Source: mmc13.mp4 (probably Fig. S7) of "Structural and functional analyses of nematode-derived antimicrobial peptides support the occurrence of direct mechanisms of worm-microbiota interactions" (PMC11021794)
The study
The authors searched proteins released by gut-dwelling parasitic nematodes for putative antimicrobial peptides, made two of them in yeast (Tsap, a saposin-domain peptide from Teladorsagia circumcincta, and Hmet, a ShK toxin-domain peptide from Haemonchus contortus), and tested them on bacteria.

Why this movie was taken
To follow single Bacillus subtilis cells before, during and after peptide exposure. Phase contrast, no fluorescent marker. One narrow trench (about 1 µm wide) of a mother-machine microfluidic device holds a single file of cells; one end is closed, the other opens to flowing medium. The planned schedule is 90 min in LB medium, 180 min in LB with peptide, then LB again. The peptide is probably Tsap, but the caption does not say; Hmet or an untreated control is possible. The printed label gives the medium (LB in the first and last frames). Images were acquired every 1 min; printed clock 0 to 960 min. Scale bar 2 µm.

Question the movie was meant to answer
Do growth, division or integrity of individual cells change with the medium, and if so, when and where in the trench?

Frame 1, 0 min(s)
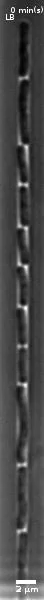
A single file of *Bacillus subtilis* cells lives in this trench, fed from its open end beside the flow channel. Nutrients, and later any peptide, must diffuse inward past the other cells, while growth at every position pushes neighbours toward the exit. The cell at the closed end can therefore be followed for generations. Each rod elongates by inserting new peptidoglycan into its side wall, then builds a mid-cell septum that is split to separate the daughters. As a Gram-positive, it has a thick wall but no outer membrane. A saposin-like peptide would probably act on the plasma membrane, though the peptide used here is not confirmed. The experiment asks whether exposure slows elongation, blocks division or breaks cells open, and whether they recover.

At this point, in LB, the population looks intact and its cell lengths suggest active cycling. About eleven phase-dark rods, their cytoplasm dense and retained, fill the trench, with bright gaps marking separated poles. Most measure roughly 4 to 8 µm, the twofold spread expected of unsynchronised dividing cells; several adjacent 4 µm cells are probably recent sisters. The longest could hide septa that phase contrast does not resolve. No ghosts or lysed cells are visible, but one frame cannot show growth rate.

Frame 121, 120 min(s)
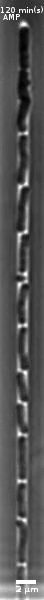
The population keeps growing and dividing through the switch from LB to peptide, which the label marks at 90 min. A body under 1 µm, probably a minicell cut off by an off-centre septum, sits about 13 µm from the closed end at 100 min and is carried to about 25 µm by 120 min, so the cells behind it nearly doubled their length in 20 min, close to fast growth in LB. Most cells are now 3 to 5 µm long and phase-dark, so there is no lysis or general filamentation to suggest ruptured membranes or blocked division.

The closed-end lineage behaves differently. Before any peptide its cell reaches about 10.5 µm without a visible cleft, near 54 min, and by 60 to 80 min it has thickened and its pole bends sideways. The peptide did not start this; confinement or local wall disturbance are possible causes. Small knobs become distinct on its flank by about 98 min, minutes after the switch, and by 120 min its outline is knobbly and kinked. The peptide could have worsened this, although the cytoplasm remains dense.

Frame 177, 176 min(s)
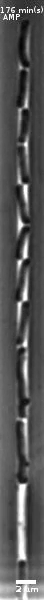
Elongation and division continue for over an hour in peptide, so the population as a whole is not arrested. The minicell travels from about 25 to 50 µm from the closed end between 120 and 140 min, and the smooth cells nearest the closed end lengthen together from about 14 to 32 µm between 152 and 176 min, doubling in about 20 min.

The closed-end lineage is smooth again from about 124 min, because a division near 122 min leaves the knobs on the outer daughter. Pole wall is known to turn over little in this species (PMC7078482), so deformed wall is probably passed to particular descendants. The knobbed cell divides near 148 min, and its two daughters then lengthen only from about 4.9 to 7.2 µm and 4.6 to 6.6 µm by 176 min, doubling in about 45 min. Their wall or metabolism is probably impaired, while smooth relatives in the same peptide grow normally. Recovery during exposure weakens my suggestion that the peptide worsened the kinking.

The first possible losses come near the exit. At 164 min a 2.5 µm phase-bright stretch briefly opens where a rod of about 3 µm lay; it lysed, or outer cells slipped outward. Between 174 and 176 min two wavy sister rods of about 4.5 µm, next to the knobbed cells, vanish and leave 7.6 µm of medium. Lysis is probable, with peptide or wall weakness as possible causes.

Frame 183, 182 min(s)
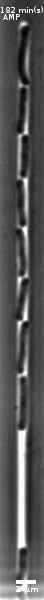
Two misshapen cells near the exit break open in turn, the outer one between 178 and 180 min and its inner neighbour by 182 min. Each is dense and knobbed in one frame and gone two minutes later, leaving a phase-bright stretch now about 11 to 12 µm long. Since the cell at the mouth stays in place and the inner cells do not jump outward, the file did not simply slip. Sudden lysis fits best, which also makes lysis the likelier origin of the earlier gap.

Turgor probably burst these cells where their walls were weak, emptying the cytoplasm. Peptide damage to the membrane, or autolysins triggered by it, could contribute. However, the deformities began in LB, and the dense cell at the mouth, where exposure should be highest, survives. Peptide exposure alone therefore explains the pattern poorly.

The eight smoother inner rods lengthen together by about 25% in six minutes, a doubling time near 19 min, so their growth continues unhindered.

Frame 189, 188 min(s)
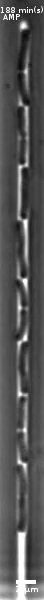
The eight inner rods keep growing and dividing roughly 90 to 100 min into peptide. The file they form lengthens from about 41 to 51 µm in six minutes, again doubling in about 18 to 19 min, and it pushes smoothly into the space left by the burst cells. By 188 min, bright mid-cell clefts split four of the eight, including the closed-end cell, into probable daughters of about 3 to 4.5 µm. Septa built earlier are probably now being split by wall hydrolases, and the scattered positions suggest that each cell follows its own cycle. None of these rods lyses, including the outermost, about 7 µm long and apparently undivided.

The cell at the mouth vanishes between 182 and 184 min. It may have burst, or flow may have carried it off once the cells behind it were gone. I used its survival as evidence against peptide-driven lysis; that argument is now weaker, although healthy growth throughout the file still argues against general killing.

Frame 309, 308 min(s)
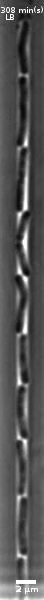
The population grows through the rest of the peptide phase and into LB, whose label returns at 270 min. Inner cells refill the space left by the burst cells at about 192 min. Thereafter the rods stay smooth, mostly 4 to 7 µm, with bright clefts or folds marking division sites. The inner file doubles in about 20 to 22 min on both sides of the switch, so there is no sign of a growth or division block, or of one being released.

Between 264 and 266 min, still in peptide, a phase-bright space of about 5 µm opens at the closed end, but no cell is lost. Eight successive rods keep their order and nearly their lengths, and all lie 4 to 7 µm farther out, so the whole file has slipped toward the exit. Flow at the mouth or release of a jam could have moved it. The two innermost rods then lengthen into the space, from 8.9 to 12.2 µm between 278 and 286 min, while their outer boundary hardly moves; the closed end is full again by 286 min. This gap is therefore no evidence of killing.

From 300 to 308 min the innermost rod lengthens only from about 4.6 to 5.1 µm, while its neighbour grows from 5.5 to 7.2 µm. That may be an early sign of trouble in this one cell.

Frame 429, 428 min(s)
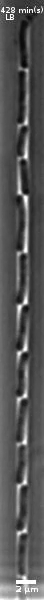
The population keeps growing in LB, but one closed-end rod falters and then lyses, over an hour after the medium switched back. It lengthens only from about 5.1 µm at 308 min to 6.9 µm at 332 min, less than half the normal pace, and then stops, while its neighbour's lineage still doubles in about 20 min. It pales steadily from about 312 min but keeps its outline to 340 min. Between 342 and 346 min the outline dissolves into a phase-bright space of the same length. The membrane probably leaked cytoplasm for half an hour before the wall gave way, unlike the abrupt bursts near the exit. The next cell's inner boundary stays put meanwhile, so this is lysis and not outward slippage.

The neighbour survives. The file slides inward in two steps between 346 and 354 min, and together with growth this refills the closed end by about 356 min; dense rods persist there through 428 min. Elsewhere rods of roughly 3 to 7 µm keep dividing, with no filaments.

The rod slowed within about 40 min of peptide removal, so delayed peptide damage is possible. Confinement, inherited wall defects, spontaneous autolysis or prophage induction could equally explain one loss among growing neighbours.

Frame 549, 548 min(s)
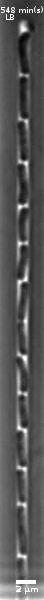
The population keeps growing in LB for another two hours, and no full-length gap or pale cell appears like those left by the earlier losses. The closed-end rod stays dense and about 4 to 5 µm long at every 20 min sample. Between 488 and 508 min it is apparently replaced by two abutting rods totalling about 8 µm, while its neighbour's lineage also nearly doubles, so growth still resembles that during peptide.

The population remains divided into rods mostly 3 to 6 µm long. By 548 min many measure 3 to 4 µm, probably because several have just divided; one sample cannot establish a lasting size change.

A small phase-bright space at the closed end reaches about 1 µm by 548 min. The intact rod may have slid outward, or a minicell or fragment may have lysed. With no recognisable further loss, continuing delayed peptide damage looks less likely, though a lysis refilled within 20 min could be missed.

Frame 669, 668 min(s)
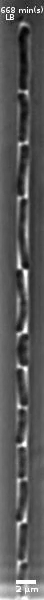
The whole file slips outward twice, opening the closed end without losing a cell, more than five hours after the return to LB. Two abutting rods of about 4 µm, probably recent sisters, occupy this end at 608 min. Between 610 and 612 min the file moves out by about 3.5 µm, and between 614 and 616 min by about 4 µm more, leaving roughly 8 µm of phase-bright medium. Each time successive rods keep their order and nearly their lengths, so both sisters survive. A disturbance at the channel, or sudden release of cells jammed against the walls, could move the file; the movie does not show which.

Growth continues through this. The innermost rod's outer boundary hardly moves from 616 to 624 min, so it elongates inward, from about 5.0 to 6.8 µm, close to the usual doubling rate. The file then slides back toward the closed end, which is full again by about 636 min.

By 668 min the inner five rods are 5 to 7 µm long, against 3 to 4 µm for most outer cells. Shared recent ancestry may have brought them late into their cycle together, so the short lengths at 548 min were not lasting.

A phase-bright space at the closed end does not by itself mean lysis. These cells stayed intact, so the interval gives no support for delayed peptide damage.

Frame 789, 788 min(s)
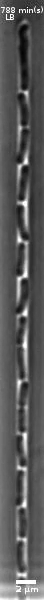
The population keeps growing and dividing in LB, but two neighbouring rods are lost abruptly in mid-file, about seven hours after the peptide ended. At 694 min dense, smooth rods of about 3.3 and 3.5 µm lie 30 to 37 µm from the closed end. By 696 min both are gone, leaving a 3.4 µm phase-bright space, and the cells outside them have moved inward by nearly 2 µm. Growth closes the gap by 698 min. Recognisable cells border it on both sides, so the pair cannot have escaped and must have lysed. The two had lengthened by only about 10% from 688 to 694 min, less than half the usual pace. They are probably sisters, so an inherited fault or prophage induction could have acted in both; a direct peptide effect is unlikely this late.

At the closed end no cell is lost, and growth matches a doubling time of about 20 min. The end rod of about 7 µm at 748 min becomes, by 768 min, a file of roughly 14 µm: an end rod of about 7 µm and two of about 3.5 µm. The same pattern recurs by 788 min. Sampling once per generation thus probably catches this lineage at a similar cycle stage each time. The end rod looks undivided while its probable nieces have separated, but faint clefts here at 708 and 728 min favour ordinary septation. The pole is slightly hooked at times, yet the rod stays dense.

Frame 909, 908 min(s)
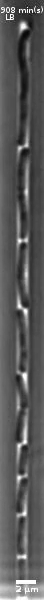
The population keeps growing in LB, but cells at the closed end now elongate further before visibly separating. The end rod, about 7 µm and slightly wavy at 808 min, is replaced by 828 min by about four cells of 3 to 4 µm. By 888 min the end file is about 10 µm long, with a faint cleft between rods of roughly 5.3 and 4.3 µm. By 908 min these have become rods of about 11.5 and 9 µm, so growth still doubles in about 20 min. The end rod, the longest seen so far, shows no clear cleft. Its septa may be unsplit and unresolved, or division may be lagging. Its ancestor reached about 10.5 µm undivided near 54 min, before any peptide, and the peptide left over ten hours ago, so a direct effect is unlikely.

A phase-bright space of about 0.6 µm beside the hooked end pole at 868 min closes by 884 min. It reopens when the file slips outward by about 1 µm between 884 and 886 min, so no fragment need have lysed, and no full-length cell is lost. The steady 20-minute cycle phase I suggested for this lineage did not hold.

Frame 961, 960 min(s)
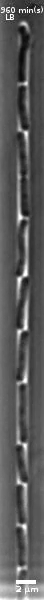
The closed-end lineage keeps dividing and returns to shorter lengths, so its roughly 12 µm rod at 908 min was not blocked. By 916 min it has become rods of about 8.5 and 7 µm. The end rod then divides between 924 and 934, 934 and 944, and 952 and 960 min, its inner daughter falling from about 8 to 6.3 to 5.6 µm. Growth still doubles in about 19 min, so length falls because divisions slightly outpace growth. Delayed separation of existing septa, or temporarily late septation, could explain the long phase.

The pole fills the closed-end space by 924 min, and its hook persists or recurs, as expected of an old pole with little wall turnover. No cell is visibly lost.

Overall, the inner file doubles in about 20 min before and during peptide and 21 min after it, so growth rate barely changes with the medium. Cells are lost near the exit during peptide, once at the closed end soon after it, and once in mid-file hours later in LB. Several of them had slowed before they lysed. Without an untreated trench, a small peptide contribution remains possible, but general killing or growth arrest does not fit.

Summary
*Bacillus subtilis* rods elongate, divide and push their descendants toward the medium channel, while the closed-end lineage stays. Before peptide, by 60 to 80 min, that lineage thickened and its pole bent; knobs were distinct by about 98 min, just after the switch to peptide at 90 min. A division near 122 min left the end cell smooth and put the knobs on its outer sister, whose daughters then doubled only about every 45 min. Near the exit, two wavy sister rods vanished at 174 to 176 min and the two knobbed cells at 178 to 182 min, most likely by lysis; a short rod may have been lost at 164 min, and the mouth cell burst or washed away by 184 min. Growth refilled the trench by about 192 min. After the return to LB at 270 min, one closed-end rod slowed, paled from about 312 min and lysed at 342 to 346 min. Two mid-file rods lysed at 694 to 696 min. Other large gaps at the closed end, at 266 and 612 to 616 min, came from the whole file slipping outward with no cell lost. Closed-end rods grew unusually long around 908 min, then divided back to ordinary lengths by 960 min.

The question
Partly answered. Growth and division continued across both switches: the inner 15 µm of the file doubled in about 20 min before and during peptide and 21 min after it. The frames at 0, 428, 668 and 960 min show similar dense, divided files. Integrity failed only in individual cells: near the exit at about 164 to 184 min in peptide, at the closed end by 346 min in LB, and in mid-file by 696 min in LB. General killing or growth arrest does not fit. A small peptide contribution to lysis remains possible, because the exit losses fell 75 to 95 min into exposure and the closed-end rod slowed soon after it ended. The peptide is unconfirmed and there is no untreated comparison. In a second trench from the same study, printed with the same schedule, a slow-growing closed-end rod also faded and vanished by 316 min, so delayed damage deserves a test.

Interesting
1. Slow elongation preceded lysis in three separate cases: the knobbed pair, the paling closed-end rod and the mid-file pair. This suggests that growth falters before the wall fails. Confidence is moderate, from few cells. Track elongation with a membrane-permeability dye in many trenches, with and without peptide, and test autolysin and prophage-deficient mutants.

2. Cells burst abruptly within two minutes or leaked for half an hour. The first would fit wall rupture and the second a failed membrane inside an intact wall; both mechanisms are guesses. Follow cytoplasmic GFP, membrane potential and fluorescent D-amino acids together.

3. Closed-end cell length rose and fell, to about 10.5 µm before peptide and 12 µm at 908 min, while doubling time stayed near 20 min. Septation or daughter separation may vary independently of growth. Confidence is low to moderate because thin septa are unresolved. Image FtsZ and a membrane dye every minute.

